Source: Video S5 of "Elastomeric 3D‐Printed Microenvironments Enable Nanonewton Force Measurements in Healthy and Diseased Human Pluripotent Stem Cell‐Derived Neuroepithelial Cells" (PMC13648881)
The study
The authors 3D-print soft elastomer (IP-PDMS) scaffolds with thin suspended beams, designed as force sensors, and place on them neuroepithelial stem cells made from human induced pluripotent stem cells of healthy donors or of patients with TSC2 mutations (tuberous sclerosis complex).

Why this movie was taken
It is one of six time-lapses (S3–S8) from the live confocal experiment. Red: F-actin in cells (SPY650-FastAct live probe). Blue: autofluorescence of the printed scaffold, which has large supporting pillars, thin beams (about 70 µm long) spanning between them, and groups of short micropillars on a pedestal. One panel, shown as a tilted 3D view; the right half of the frame is empty. In the experiment, z-stacks were taken over 64 h, every 4 h for 16 h, then every 2 h for 28 h, then every 4 h. It is unsure how the 23 frames map onto these times, and the printed clock is not clearly legible. The cell line (control or TSC2) is not stated. A scale bar is present, but its value is hard to read.

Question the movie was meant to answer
How do the cells' shape and position relative to the scaffold change over time, and does the shape of the beams change?

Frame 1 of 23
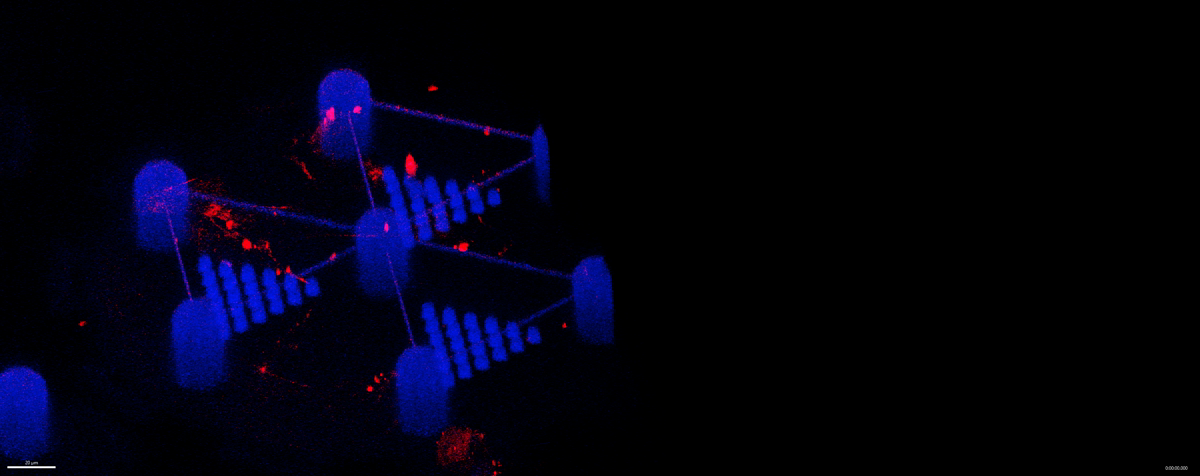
Neuroepithelial stem cells, the human precursors of neurons and glia, are settling on a soft elastomer scaffold that can report their pull. Such cells normally grip a surface through integrin adhesions, push out actin-rich protrusions, and contract actomyosin against those anchors; a thin beam suspended between pillars should bend if that force is large enough. TSC2 normally restrains mTORC1, and in mouse fibroblasts its loss gives rounder cells with abundant stress fibres (PMC4216017), which is one reason to compare patient and control cells, although the line here is not stated. The experiment asks how cells reshape and reposition over about 64 h, and whether they deform the beams.

At the start, the cells have barely colonised the structure. FastAct marks F-actin in small, compact foci on a few pillars, on the tip of one micropillar and at isolated points along beams, probably rounded cells, cell fragments or local adhesions. A looser trail with fine streaks seems to join the left pillar to the nearest micropillars, but the companion view from above places most of it on the base behind that pillar, probably a cell spreading there with thin processes. A broader, grainy patch beyond the front pillar may be a spread cell or a cluster. Incomplete probe uptake could hide other cells. The beams are straight to within a few tenths of a micrometre, so no cell is visibly bending one yet, and this gives the reference for later deflection.

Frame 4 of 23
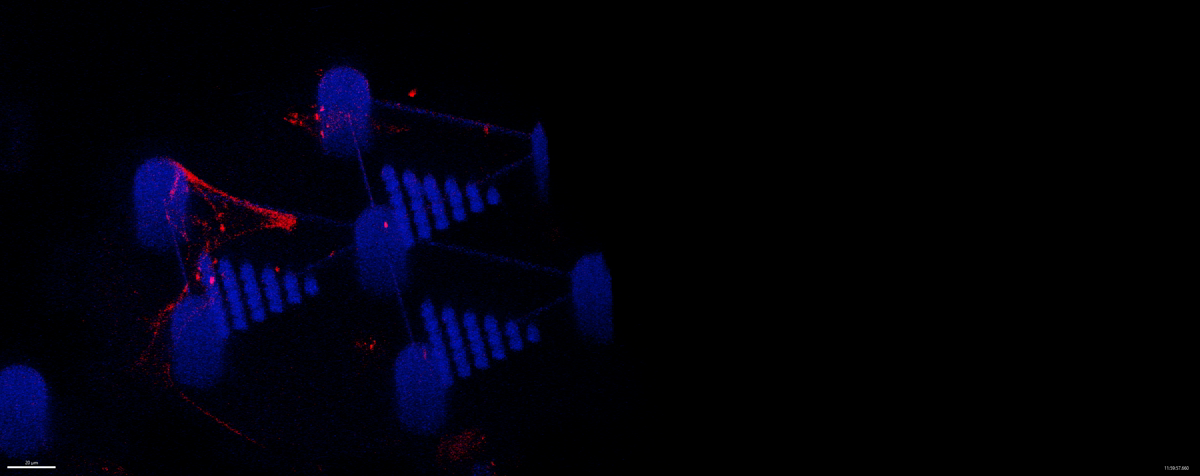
Over 12 h by the clock, cells have claimed the left pillar and begun spanning the gaps around it. F-actin first capped the pillar top, then spread as a loose, streaky sheet along the beam and down to the micropillars. It has now condensed into a dense band running from the pillar top to a broad, actin-rich end near mid-beam. Other strands reach the micropillars. A fainter trail passes outside the front-left pillar, where the view from above places it near the base, and a thin process extends beyond it.

The inward-curving free edges between these anchors are typical of tissue under tension, so actomyosin is probably contracting and bundling actin between adhesions. Whether one cell or several form this network is unclear without a membrane or nuclear marker. The beam shows no clear bend: the band curves beside it, but its uncovered part keeps its line.

Elsewhere, the bright body on the micropillar tip and several beam foci have gone, so these were probably weakly attached cells or fragments.

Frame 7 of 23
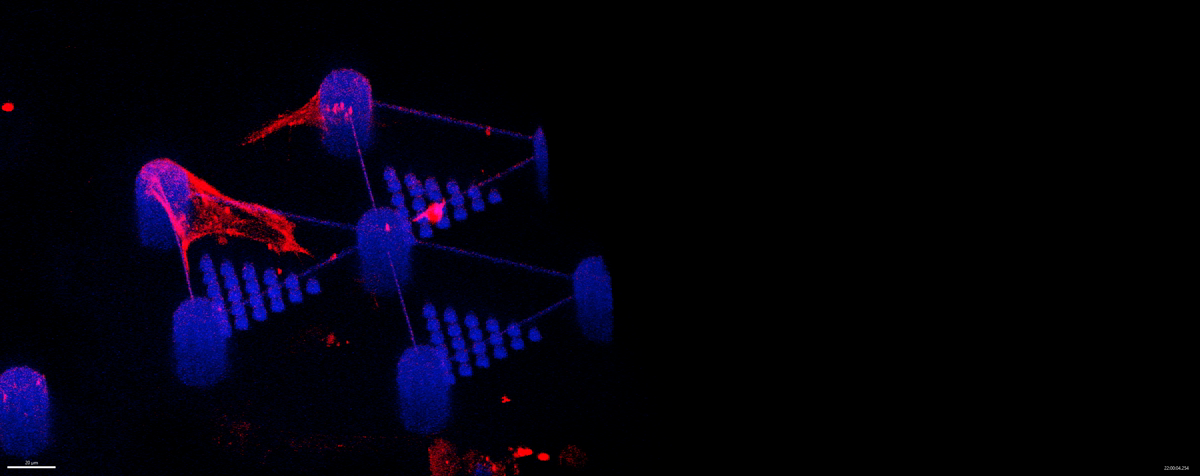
Over 10 h by the clock, the cells around the left pillar have traded loose, scattered attachments for a sheet stretched between two beams. It covers the pillar top, follows one beam toward the front-left pillar and the other toward the centre, and ends in a pointed process. Its concave free edge, rimmed by F-actin, suggests actomyosin tension between adhesions on both beams. The beam to the front-left pillar supports this: it now bows toward the sheet by just under 1 µm, so the cells already deform the sensor. The beam toward the centre bows less clearly.

The FastAct jump is not evidence of an actin surge, nor is the preceding fade evidence of loss: the scaffold's own signal dimmed and then brightened as well, and FastAct rose even on bare scaffold, so imaging conditions or probe level probably changed.

At the back pillar, a cell has drawn its patchy signal into a tapered protrusion reaching outward and down toward the base, away from any beam. A compact cell with short processes is now clear beside the back micropillars; the view from above places it on the beam from the central pillar to the far post. The front-left process has gone, so it may have belonged to a separate migrating cell.

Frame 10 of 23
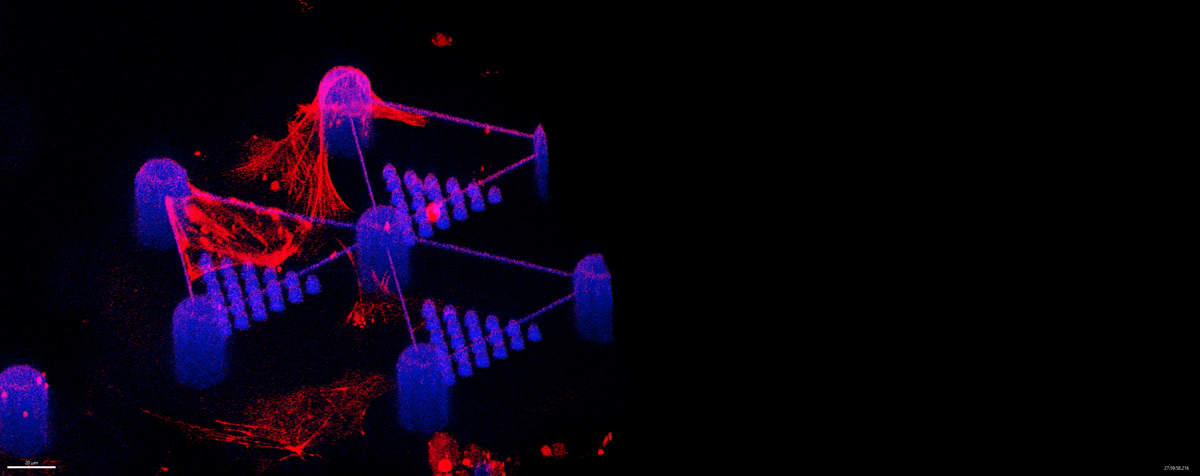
Over 6 h, the cells keep rebuilding their attachments instead of settling into one shape. The left sheet first lost its pointed process, then gathered F-actin into a thick rim around a sparser interior. It has now left the pillar top and hangs between the two beams. Cortical actomyosin cables probably carry its tension to those anchors: the beam to the front-left pillar stays bowed toward the sheet, by just under 1 µm at first and about 0.6 µm at the end, and the beam toward the centre bows by about half a micrometre.

At the back pillar, the outward protrusion collapsed before a new extension passed behind the outer beam. F-actin then appeared as a cap with long bundles fanning down toward the base, along the outer side of the beam to the central pillar and outward, which suggests strong respreading or a newly arrived cell. Signal on bare scaffold also rose, so brightness exaggerates this, but the new geometry is real.

Below, a cell with radiating, stress-fibre-like bundles spreads on what is probably the base, and another near the central pillar's foot extends fine processes. The compact cell beside the back micropillars withdrew its processes and rounded up, perhaps through weakened adhesion or division.

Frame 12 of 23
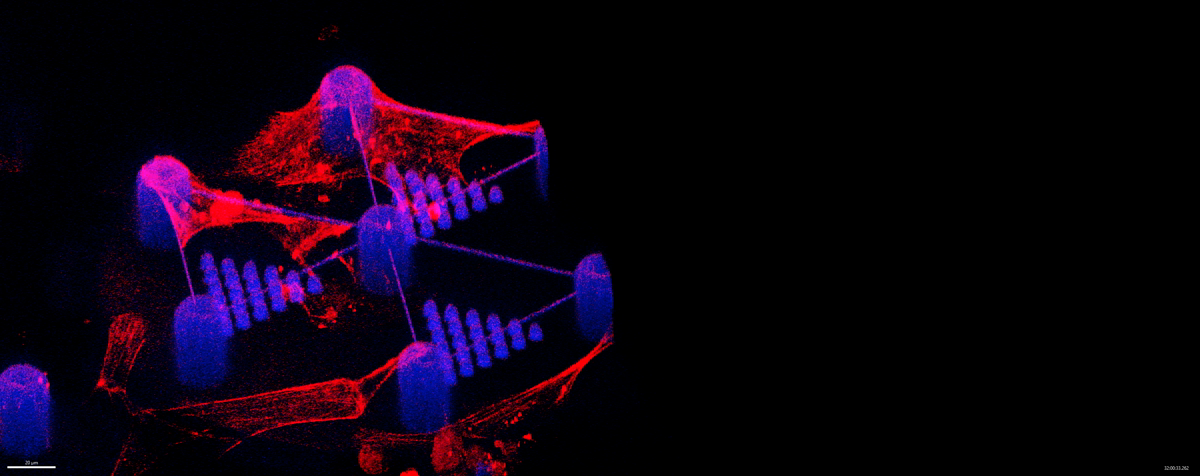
Over 4 h, the cells at the back pillar turn a fan of separate actin bundles into a suspended sheet. The bundles first swing across to the back micropillars; then F-actin fills the gap at beam height and runs along the beam to the far post. The smooth, concave edge facing that post suggests actomyosin tension between new adhesions. The two beams the sheet spans bow slightly inward toward each other, by about half a micrometre each, as expected if it pulls on both; uncovered beams remain straight.

The left sheet first loses its hold on the front-left beam, retracting toward the other beam and recapping its pillar, and the released beam nearly straightens. The sheet then regains a foothold near the pillar and stretches toward the central one, and a slight bow returns, so its anchors turn over within hours.

On the probable base, the radiating cell becomes elongated, with parallel stress-fibre-like bundles and strands reaching the front pillar, probably aligning with tension between its ends. Another cell extends from the right pillar.

The round cell beside the back micropillars stays compact throughout, making ordinary division a less likely explanation than poor spreading.

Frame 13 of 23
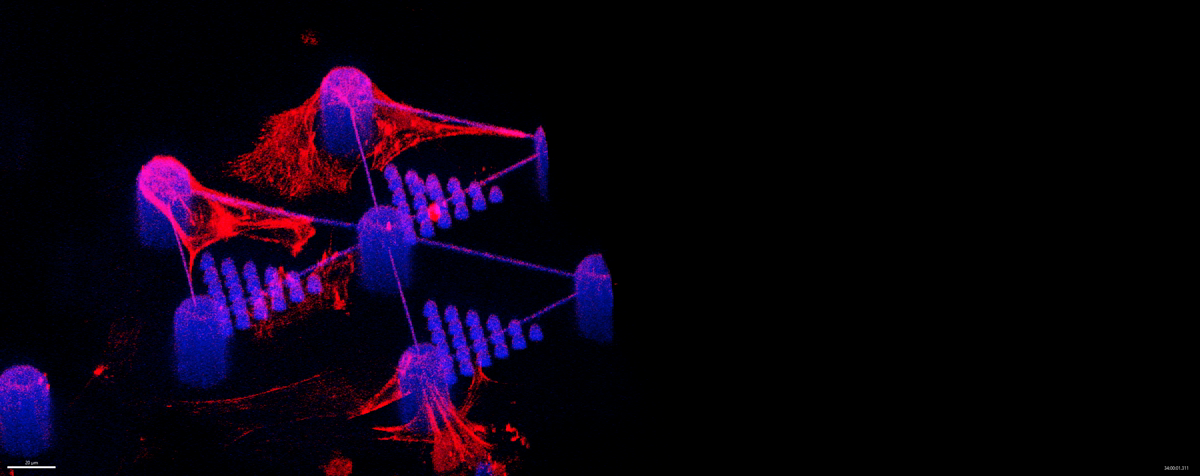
Over 2 h, the cells give up some of their longest spans and build new ones, so adhesion still looks temporary. The left sheet releases its reach toward the central pillar, and its leading end pulls back along the beam to a blunt, actin-rich edge. At its other corner it extends farther down the front-left beam. Its rounded, bright body flattens into a node where F-actin bundles meet, probably as contractile tension is redirected between the remaining anchors.

The back sheet also lets go of the micropillars and narrows along its beam. The slight inward bow of the two beams it spanned shrinks as it does so, which fits an elastic scaffold being unloaded.

On the base, the elongated cell loses most of its parallel bundles, by retraction, disassembly or a lower imaging depth. Thick F-actin bundles now converge up the front pillar, suggesting a cell is anchoring there. Another cell spreads beneath the left micropillars, while the compact cell at the back stays put.

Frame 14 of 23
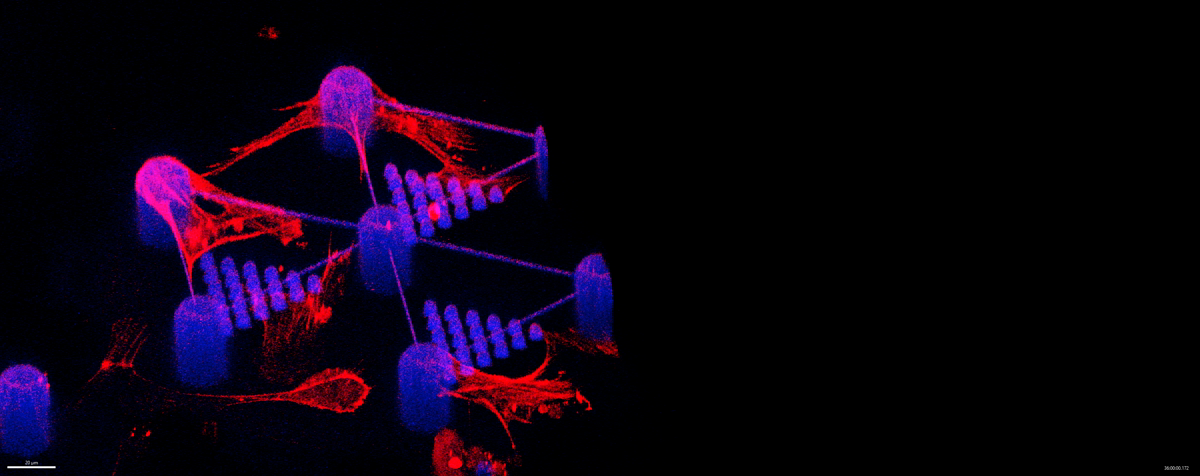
Over 2 h, the cells redistribute their adhesions again, mostly by swapping broad contacts for narrow ones. At the back pillar, the wide, ruffled lamella on the outer side collapses into a slender F-actin process. It points toward the left pillar in this view, but from above it passes behind that pillar near the base, as if most of the edge retracted while one adhesion held; a second spike runs down the beam to the central pillar. On the other side, the sheet gives up most of its reach along the far beam and spreads down past the back micropillars. The two beams that had bowed slightly under it are straight again, so the deformation was elastic.

On the base, the faint strands give way to a teardrop-shaped cell with a cortical F-actin rim and a long tail, probably the earlier elongated cell shortening its body or migrating. The bundles gripping the front pillar are gone; F-actin now stretches from its side toward the right pillar, with a concave edge suggesting tension. The left sheet keeps its main anchors, and the compact cell still does not spread.

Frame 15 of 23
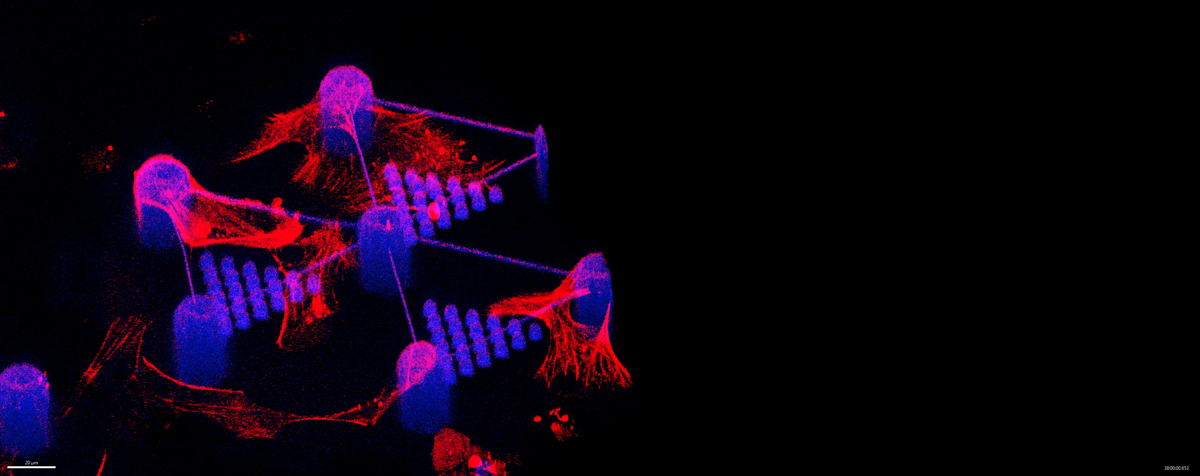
The cells make a larger exchange of anchors this time, and two pillars change occupant, within 2 h. The F-actin sheet beside the front pillar is gone, while a cell now wraps the right pillar and fans thick bundles down on both sides; the apparent arch to the micropillars is one of these fans, which from above descends behind the beam. The earlier sheet already had a strand near this pillar's foot, so the same cell probably released its rear and pulled itself across, although a newcomer is possible. The teardrop cell has probably respread into a long span with a concave edge, and F-actin now runs from it up the front pillar to cap the top.

At the back pillar, the slender process is gone and splayed bundles spread down on both sides of the beam to the central pillar. The left sheet shortens its hold on the front-left beam to one sharp corner and gathers F-actin into a thick, curved rim. That beam bows about 1.3 µm toward the sheet, the bend peaking near where the corner grips, so the shorter contact pulls harder sideways, as expected if the rim contracts.

Seen from above, the beam between front and right pillars also bows, by about 0.6 µm. The compact cell remains unspread.

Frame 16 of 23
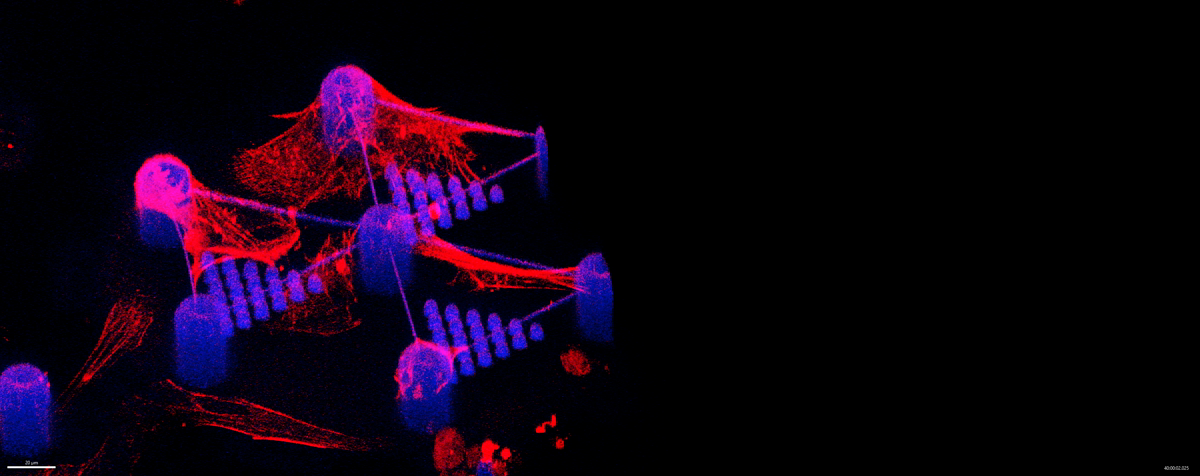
The cell fanning from the right pillar is replaced within 2 h by thick, nearly parallel F-actin bundles that start beside the central pillar. They appear to bridge to the right pillar, but the view from above shows them sloping down behind the beam and past that pillar to the edge of the imaged volume, so their far anchor is unseen. The same cell may have moved its adhesions, although a newcomer is possible. The beam in front of these bundles stays straight, as expected if they do not pull on it.

At the back pillar, the sheet regains the outer beam almost to the far post and broadens its outer lamella. Both beams it spans bow inward again, by about 0.5–1 µm, so a re-formed sheet quickly reloads them. The left sheet recaps its pillar and extends down the front-left beam, its thick rim opening into separate strands; that beam holds a bow of about 1.5 µm toward it. The long base cell lets go of the front pillar and narrows into a spindle, while F-actin left at that pillar's top reaches onto the beam toward the right pillar. The compact cell is still unspread.

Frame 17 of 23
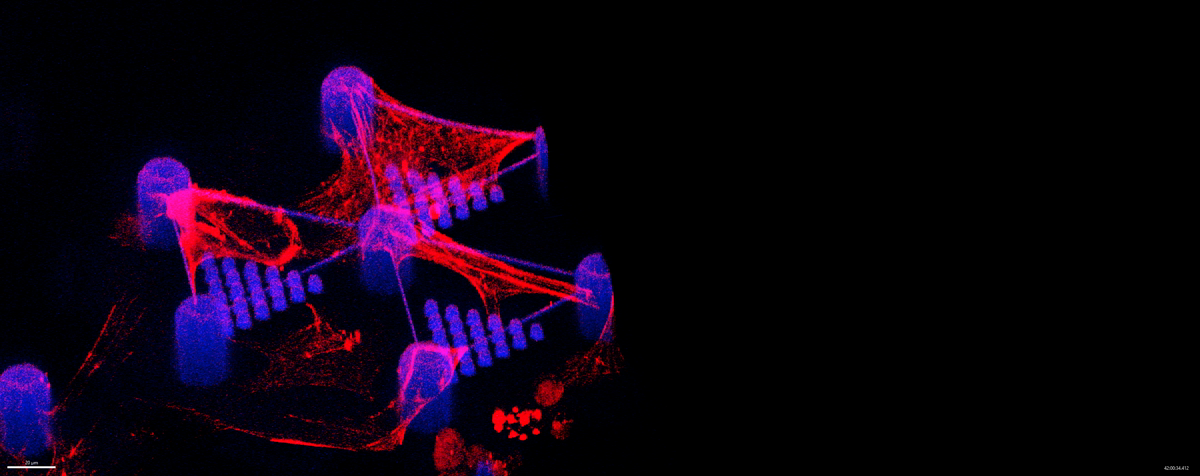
The sheet at the back pillar now pulls hard enough to bend two beams strongly. Its outer lamella has withdrawn, and F-actin fills the triangle at beam height between the outer beam, the far post and the beam to the central pillar, with a taut concave edge. Over 2 h the outer beam's bow grows to about 2 µm at mid-span, and the other beam, seen from above, bows about 1.5 µm toward it, both visible in the scaffold's own signal. Opposite bends under one sheet are what inward actomyosin contraction should produce; a beam with no sheet across it stays within about 0.2 µm of straight. Without the beam stiffness this gives no force.

The bundles beside the central pillar send a curved strand to a front micropillar and spread over the central pillar, and a thin fan again descends the right pillar. The bundles separate, still behind their beam, which remains straight. The left sheet uncaps its pillar again but keeps its rim, and the front-left beam relaxes to about 0.5 µm. The base cell reattaches to the front pillar. A nearby cluster of small, round actin-rich bodies may be a dying, fragmenting cell.

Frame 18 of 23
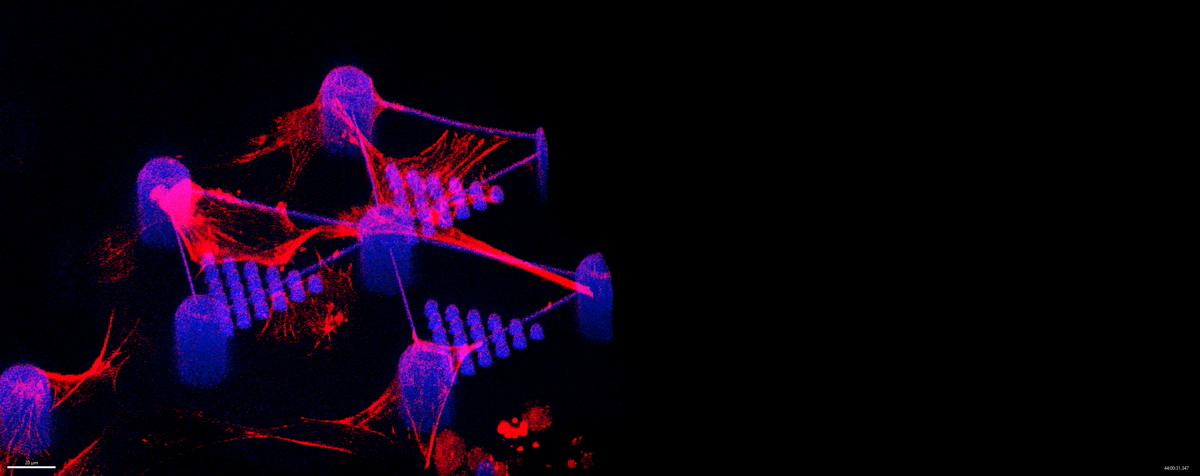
The sheet at the back pillar loses most of its contact with the outer beam within 2 h and retracts toward the back micropillars, leaving long F-actin bundles that end just short of the lost edge. The beam nevertheless keeps its bow of about 2 µm, while the beam to the central pillar relaxes from about 1.5 to 0.9 µm. The load is therefore only partly released: the bundles are probably retraction fibres still tethered to the outer beam by links too thin to see, although slow recovery of the elastomer is possible.

On its other side, this sheet re-extends a lamella outward, low behind the left sheet. The left sheet stays massed beside its pillar and regains the central one through a thick free-edge cable, which meets F-actin crossing that pillar; whether the cells are joined is unclear. The bundles beyond the central pillar drop their micropillar contact and merge into one cable, probably concentrating actomyosin tension, which slopes down past the right pillar and out of the imaged volume. The beam in front of it stays straight. F-actin also now fans from the far-left pillar onto the base.

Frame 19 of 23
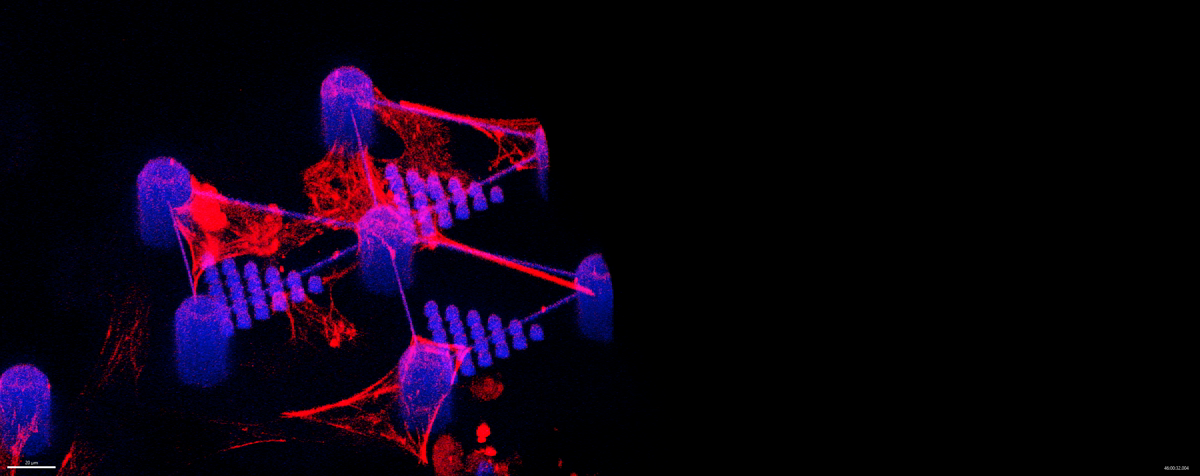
The outer beam springs straight within 2 h, losing a bow of about 2 µm, and the beam to the central pillar straightens too. The bends were therefore elastic and needed the sideways pull of the sheet. F-actin again lines the outer beam to the far post, where bundles form an open net, but thinner F-actin now fills the span to the micropillars, so actin running along a beam probably loads its ends more than its middle.

The lamella on the outer side is gone, and a meshwork of looping F-actin now fills the space outside the beam between the back and central pillars, probably by the same cell re-spreading there, though a newcomer is possible.

The left sheet withdraws from its pillar and replaces its thick cable with a faint fringe toward the central pillar. It regains the front-left beam, which bows slightly toward it, and F-actin gathers into a compact body by the pillar and a ruffled mass at the free end, perhaps contracting or rounding; division cannot be judged without a nuclear marker. The cable beyond the central pillar persists. The base cell pulls into a triangle with thick, concave edges at the front pillar, probably contracting between its anchors.

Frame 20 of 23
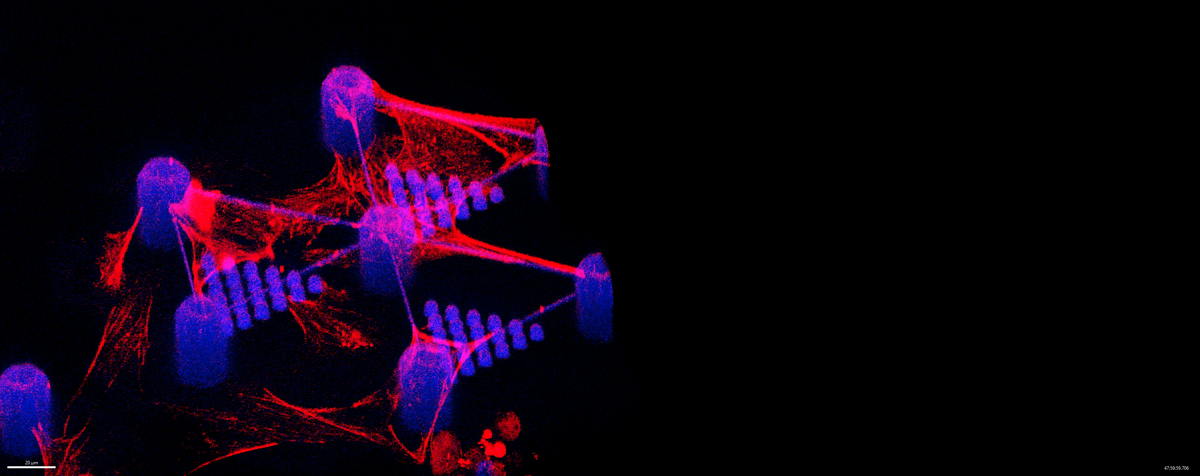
Over 2 h (the clock reads 48 h), the cells at the back replace a loose mesh with ordered F-actin. The looping network between the back and central pillars opens into bundles sweeping outward, with a smooth concave edge, as expected when actomyosin aligns actin between new anchors. Seen from above, the beam beside them bows about 0.6 µm their way, outward, the reverse of its bend under the inner sheet, so the direction of bending follows the side on which cells pull. The bundles overlap the left sheet in this view but lie mostly lower, so contact is uncertain. On the outer side, F-actin thickens into a band from pillar to far post, yet that beam stays straight; the band runs alongside it and probably loads the pillars.

The ruffled mass at the left sheet's free end flattens into a spread sheet, making contraction or temporary rounding likelier than division; the compact body stays by its pillar, from which F-actin now also descends outward. Beside the old cable, a concave-edged sheet spreads from the central pillar onto the beam to the right pillar, which begins to bow, by about 0.7 µm. The base cell at the front pillar loses its triangular shape, extending long bundles across the base.

